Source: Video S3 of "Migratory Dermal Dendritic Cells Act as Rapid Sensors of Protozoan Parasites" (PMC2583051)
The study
The authors use intravital two-photon microscopy in the ear skin of anaesthetised mice to observe dendritic cells of the epidermis and dermis, in undisturbed skin and after challenges such as a bacterial product, Leishmania major parasites or inert beads.

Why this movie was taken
It is part of the baseline description of dermal dendritic cells in non-inflamed skin, with no parasites or drug given. The mice are CD11c-YFP, so dendritic cells carry cytoplasmic YFP (yellow); the authors report that other blood-derived cells are not detected under these settings. Blue is, as in the paper's figures, second harmonic generation from extracellular matrix. Other resident skin cells are not labelled. Single panel; each frame is a maximum projection of a 21 µm stack, so depth is flattened. Frames are 30 s apart, 31 frames, with the printed clock (hh:mm:ss) running from 0 to 15 min. A scale bar is drawn, but its length is not stated for this movie.

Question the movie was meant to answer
How do dermal dendritic cells behave in resting skin, in position and in shape, over these minutes?

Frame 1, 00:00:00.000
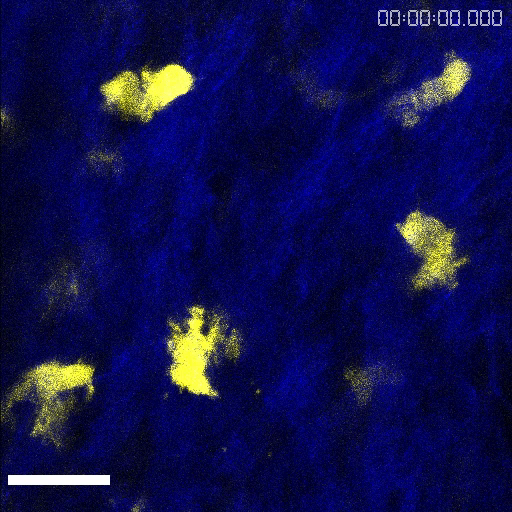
Dendritic cells in the dermis are the skin's antigen-sampling sentinels, living in a collagen-rich matrix from which some later carry antigen through lymphatics to the draining lymph node. Here CD11c-driven cytoplasmic YFP fills their bodies and thicker processes, while second harmonic signal shows the fibrous matrix, faintly streaked along one diagonal. Fibroblasts, vessels, nerves and other resident cells occupy the apparently empty spaces but are unlabelled. With no parasite or drug given, the movie asks whether resting cells hold their posts and probe with their processes, or crawl and patrol.

At time zero the dendritic cells are sparse, about five bright ones well separated in the matrix, and each has a different shape. One carries several blunt, finger-like processes on one side of a dense body that tapers to a point on the other; its neighbour is a bar with hooked and trailing extensions; another is elongated, with YFP concentrated at one end. A two-lobed profile could be one cell or two overlapping in the flattened depth. The fainter patches are probably cells only partly within the imaged volume, or low expressers. Such asymmetry suggests an active actin cytoskeleton and perhaps front-rear polarity, but a still image cannot separate crawling from stationary probing.

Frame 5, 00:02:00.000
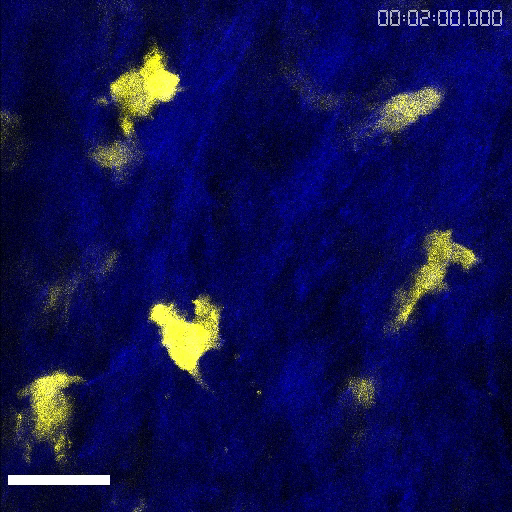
The dermal dendritic cells are crawling as well as probing, even in unchallenged skin. They head in different directions while the matrix pattern and small stationary specks hold still, so this is not tissue drift.

The cell with finger-like processes shows a full crawling cycle: its fingers first splay and reshape, then YFP-filled cytoplasm moves forward into two broad lobes, and between 1 and 2 min its pointed rear pulls in, leaving a thin tail. This fits actin-driven protrusion followed by actomyosin contraction of the rear, though neither is labelled here. The elongated cell slides lengthwise at about a fifth of a scale-bar length per minute, its formerly bright end now advancing with the rest as the rear. Its path crosses the nearby matrix streaks at roughly 20 to 30 degrees, so fibre guidance is not evident for this cell. Another cell extends a long process within 30 s and thickens it as its opposite side withdraws, while the hooked cell draws in its side arms and shifts mass into new processes.

The two-lobed profile mostly sprouts processes in place, so motility varies between cells. Its faint neighbour brightens, probably by moving into the imaged depth.

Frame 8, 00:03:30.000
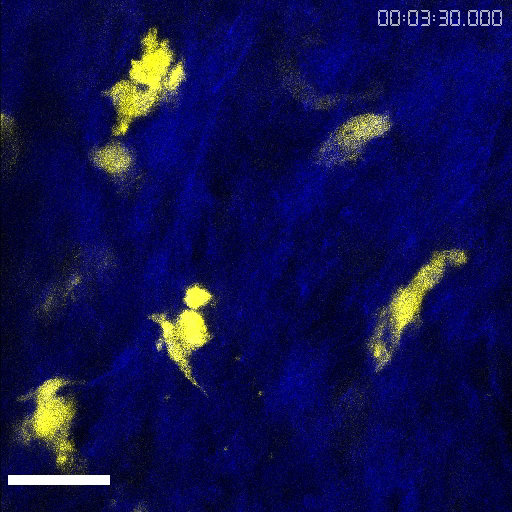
The dermal dendritic cells keep crawling, and the finger-like cell now seems to choose between its two competing fronts. One lobe thins into a remnant while the other splits into processes enclosing an unlabelled space, then YFP-filled cytoplasm gathers there as two dense, rounded masses with a narrow gap between. It may be squeezing through a tight gap in the matrix, with a thin neck too dim to see; overlapping processes around an unlabelled obstacle are another possibility. Its tail tip barely moves, so the rear is probably still attached or snagged.

The elongated cell has slid about one body length, dim front ahead of its dense rear, still oblique to the matrix streaks. The slender bar-shaped cell, by contrast, travels within about ten degrees of the streaks near it, withdrawing its rear knob and shifting its bulk toward a forked front. Fibre guidance is therefore plausible for one cell but not a general rule.

The lower cell with several trailing processes creeps slowly as it reshapes, its dense body following those processes. In the two-lobed profile the brighter lobe advances while the dimmer stays, favouring two overlapping cells without proving it. One faint cell has nearly vanished, probably by leaving the imaged depth.

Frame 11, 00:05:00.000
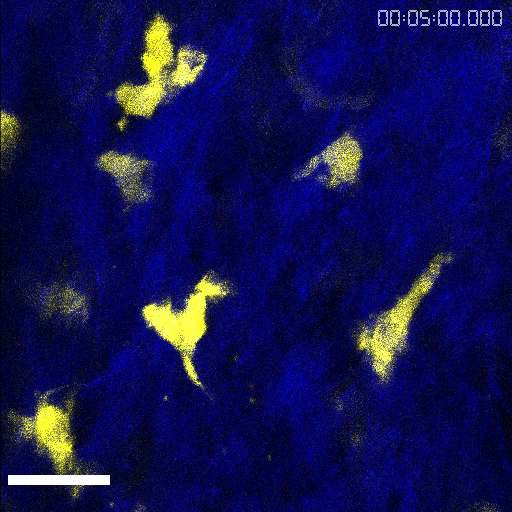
The dermal dendritic cells keep crawling by pushing out rival fronts, and the choice between them proves reversible. In the finger-like cell the two dense masses rejoin within a minute, supporting one body squeezed through a narrow neck. Cytoplasm then refills the lobe I called a remnant while the other extends a bent process, so that cell had not yet chosen. Its tail tip still holds, which probably limits its advance.

The elongated cell now turns to run nearly parallel to the matrix streaks: its rear draws in, the body becomes compact, and its front splits around an unlabelled gap. The slender cell's fork fills into a broad front, leaving a long, slowly following tail. Such splitting and refilling may let cells test routes around fibres or unlabelled cells. In microfluidic junctions, dendritic cells also insert several protrusions and retract all but one [PMC7265309].

The two-lobed profile spreads into three arms. The brighter lobe narrows and pulls upward, while a dim arm looping around a dark space connects to the dimmer lobe, which favours two overlapping cells. The lower cell withdraws its curved upper process as its body keeps edging the other way, about half a scale-bar length since the start.

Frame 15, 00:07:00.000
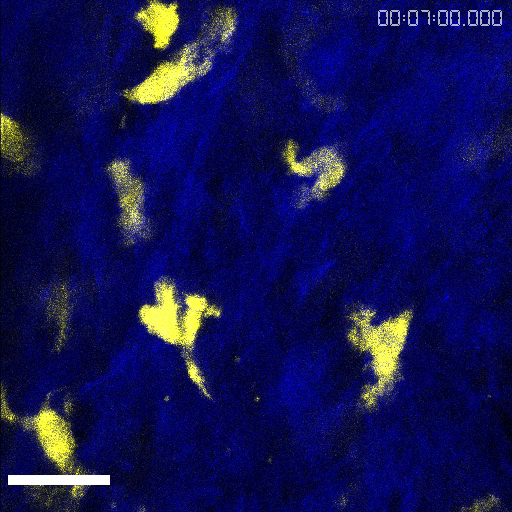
The dermal dendritic cells keep crawling, and the clearest event is a separation: the three-armed profile parts into two bodies. One pulls away and rounds up, while the other stretches obliquely to the matrix streaks behind a dim, spreading front, leaving a thin trailing strand. This confirms two overlapping cells; nothing here suggests division.

The slender cell hauls in its long tail steadily over the two minutes, shortening by about a quarter while its projected area hardly changes and its YFP brightens only slightly. Its cytoplasm is therefore redistributed into a shorter, broader body. That fits actomyosin contraction at the rear, while a leading process and a new side lobe push out.

The elongated cell now probes more than it glides, at about half its earlier speed: its two front arms diverge around an unlabelled gap, one gaining cytoplasm and bending aside. The finger-like cell retracts its bent process, then grows a finger from the opposite lobe and another side process. Its tail tip still holds and its body hardly advances, so vigorous protrusion alone does not move a cell.

A dim arc-shaped cell withdraws one end and lengthens the other along the same curve, as if sliding around a rounded unlabelled structure.

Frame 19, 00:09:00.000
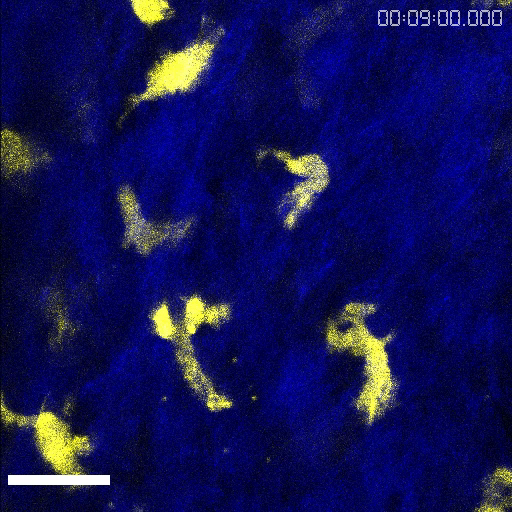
The finger-like cell appears to be reversing polarity. Its two lobes shrink while the thin tail thickens into a broad stalk, and the tip flares into a foot that creeps outward, mostly after 8 min. YFP-filled cytoplasm has therefore probably flowed toward the old rear, so the tail I called an attached rear is now behaving as a rival front. The other lobe still sprouts a side process, so the reversal is incomplete.

The slender cell withdraws its rear corner to a small spike as its bulk shifts toward the leading end. Its side lobe branches, then closes around an unlabelled space, perhaps a fibre bundle, another cell or just a gap between overlapping processes. The elongated cell lengthens both arms while its body edges forward, still uncommitted.

In the separated pair, the stretched cell's bulk moves forward while its dim front is already pulling back after 8 min, so the body shortens from both sides and leaves a thin tail fixed behind it. Its neighbour slides partly past the field edge but remains visible. A dimmer cell draws in its upper end and, from 8:30, pushes an arm sideways, becoming L-shaped. The lower cell, its body now still, starts a side bud.

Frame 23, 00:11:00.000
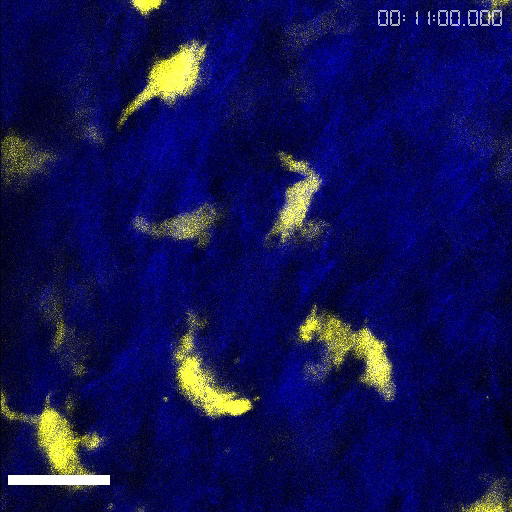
The finger-like cell completes its reversal: its old front has become its rear. One lobe shrinks to a knob by 9:30, the other dwindles by 10 min, and both collapse into a thin, fading remnant while YFP-filled cytoplasm fills the former stalk. The foot gains only a little ground, so the cell mainly relocates its contents, probably by contraction at the old lobes and flow toward the new front.

Other cells are also choosing between fronts. The elongated cell shortens one arm and pours its bulk into the other, which then forks again. The L-shaped cell pulls in its older arm and moves along the sideways one, leaving a small tail. The slender cell opens its loop and fills the side lobe, while its former leading end makes a last spike by 10 min and then retracts, so that end was not a settled front.

The stretched cell stalls: its dim front withdraws and its tail tip holds. Motility therefore seems intermittent.

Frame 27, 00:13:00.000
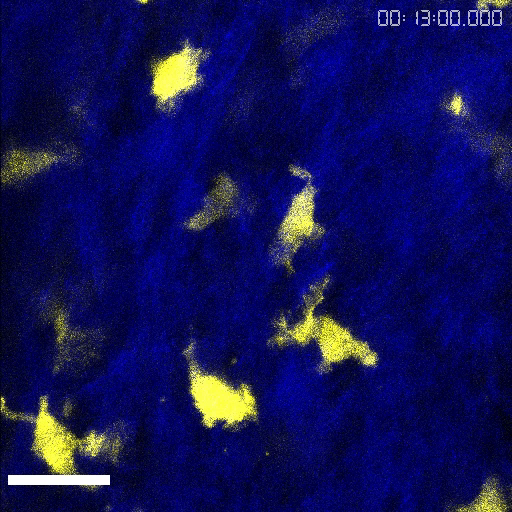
The dermal dendritic cells show that pulling in a rear and gaining ground are separable steps. The stretched cell's tail, which had been holding, shortens quickly and is gone by 12:30, yet its body stays put and becomes compact. Probably contraction freed a rear that was adherent or snagged, without a stable front to advance; neither adhesion nor contraction is labelled. The finger-like cell likewise gathers YFP-filled cytoplasm into a thick body and thins its old-front remnant to a tail, but its new front barely advances.

The formerly L-shaped cell, by contrast, clearly travels, drawing in its rear behind a bending front. The elongated cell, now trailing its losing arm as a hooked tail, also moves, but at only about a third of its opening speed: its front briefly encircles an unlabelled spot at 12:30, then largely fills in by 13 min.

The slender cell, now arched, withdraws one end and a briefly extended lower process while lengthening branches on the opposite side, so it is repolarising. The lower cell's side process fans out into branches while its body stays put. Near one edge, a small bright tip appears beside a dim profile, probably a process entering the imaged depth.

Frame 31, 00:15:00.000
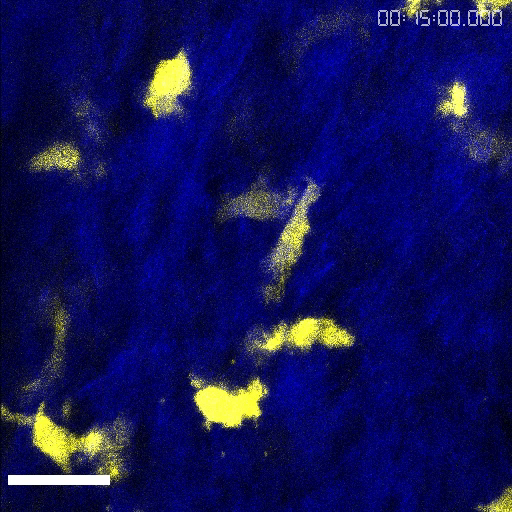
The dermal dendritic cells are still crawling at 15 min without stopping together, and the slender, arched cell now commits to a direction. It withdraws its upper branch within a minute, then YFP-filled cytoplasm shifts into the side branch as the opposite end shortens, turning a branched cell into a bar behind a dim, spreading edge.

The finger-like cell keeps its thick body nearly in place while it swaps a lower process for a side horn. Its tail shortens abruptly only after 14:30, probably by release of an attached or snagged end. The elongated cell straightens its hooked tail and slides slowly lengthwise, only roughly along the matrix streaks, briefly pulling back its front before re-extending it. The formerly L-shaped cell travels until its front meets the elongated cell's rear in projection; actual contact is unproven. A cell long cut by the field edge crawls fully into view, and the small bright tip grows into a lobed structure, supporting entry into the imaged depth.

Over these 15 minutes, resting dermal dendritic cells both migrate and reshape, intermittently. The two longest travellers among the brighter cells share a similar heading, but others go elsewhere. That would suit surveillance, though no antigen uptake is shown.

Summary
Dermal dendritic cells move through the skin's fibrous matrix by crawling, probably using actin-driven protrusion and actomyosin contraction, neither labelled here. From the first two minutes they extend rival processes, fill some with YFP-labelled cytoplasm and withdraw others. The elongated cell glides until about 5 min, at first oblique to the matrix streaks and then nearly parallel, probes with two arms at 7 min, and commits to one by 11 min. The slender cell travels along the streaks, hauls in its tail by 7 min, arches by 11 min and becomes a bar by 15 min. The finger-like cell protrudes vigorously behind a held tail until 7 min, then reverses: its tail region becomes the new front by 11 min. A compound profile separates into two overlapping cells by 7 min; one slides out of the field by about 13:30, while the other stalls and loses its tail by 12:30. A dimmer cell turns through an L shape and travels over one scale-bar length. The lower cell creeps about half a scale-bar length in 5 min, then its body halts while a side process branches by 15 min. The matrix pattern shifts by less than a twentieth of a scale bar.

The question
In this field, resting dermal dendritic cells are motile and continually change shape. Between 0 and 15 min, the elongated cell shifts by about two scale-bar lengths and the slender cell by about one and a half, but the finger-like cell by about 0.6. Speed is intermittent: the elongated cell covers about 0.27 scale-bar lengths per minute until 3:30 but about 0.1 after 7 min. Those two travellers share a similar heading, but the finger-like, L-shaped and departing cells go elsewhere, so the field has no common direction. In the companion epidermal movie, Langerhans cell bodies stay put over the same 15 min. The movie answers the qualitative question clearly, but speed and population variation only partly: the bar is uncalibrated, depth is flattened and few cells are followed. It shows neither antigen uptake nor the purpose of movement.

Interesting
The finger-like cell turns its thin tail into a front between 7 and 11 min. Polarity may be reversible without an obvious external cue. The reshaping is clear; the mechanism is a guess. In a companion movie one pertussis-toxin-treated cell still protrudes but shuttles back near its start, so Gi signalling may support persistence. Imaging F-actin and myosin II reporters in the same cells would test whether contraction moves to the old front before flow.

Processes part around unlabelled gaps, one body looks pinched into two masses at 3:30 before rejoining by 5 min, and a dim arc-shaped cell slides along its own curve throughout, as if around a rounded structure. Unlabelled tissue may steer these cells as much as fibres do. I am moderately confident of the squeezing, less of the obstacles. Full z-stacks with nuclear, collagen, vessel, follicle and stromal labels would test it.

The lower cell's body halts from 5 to 15 min while its processes remain active, and the stretched cell also stalls. In microchannels, immature dendritic cells alternate fast movement with slow phases of antigen capture [PMC4491822], so these could be temporary pauses rather than a sessile subset; confidence is low. Hours-long tracking with a fluid-phase antigen and subset-marker staining would distinguish these.

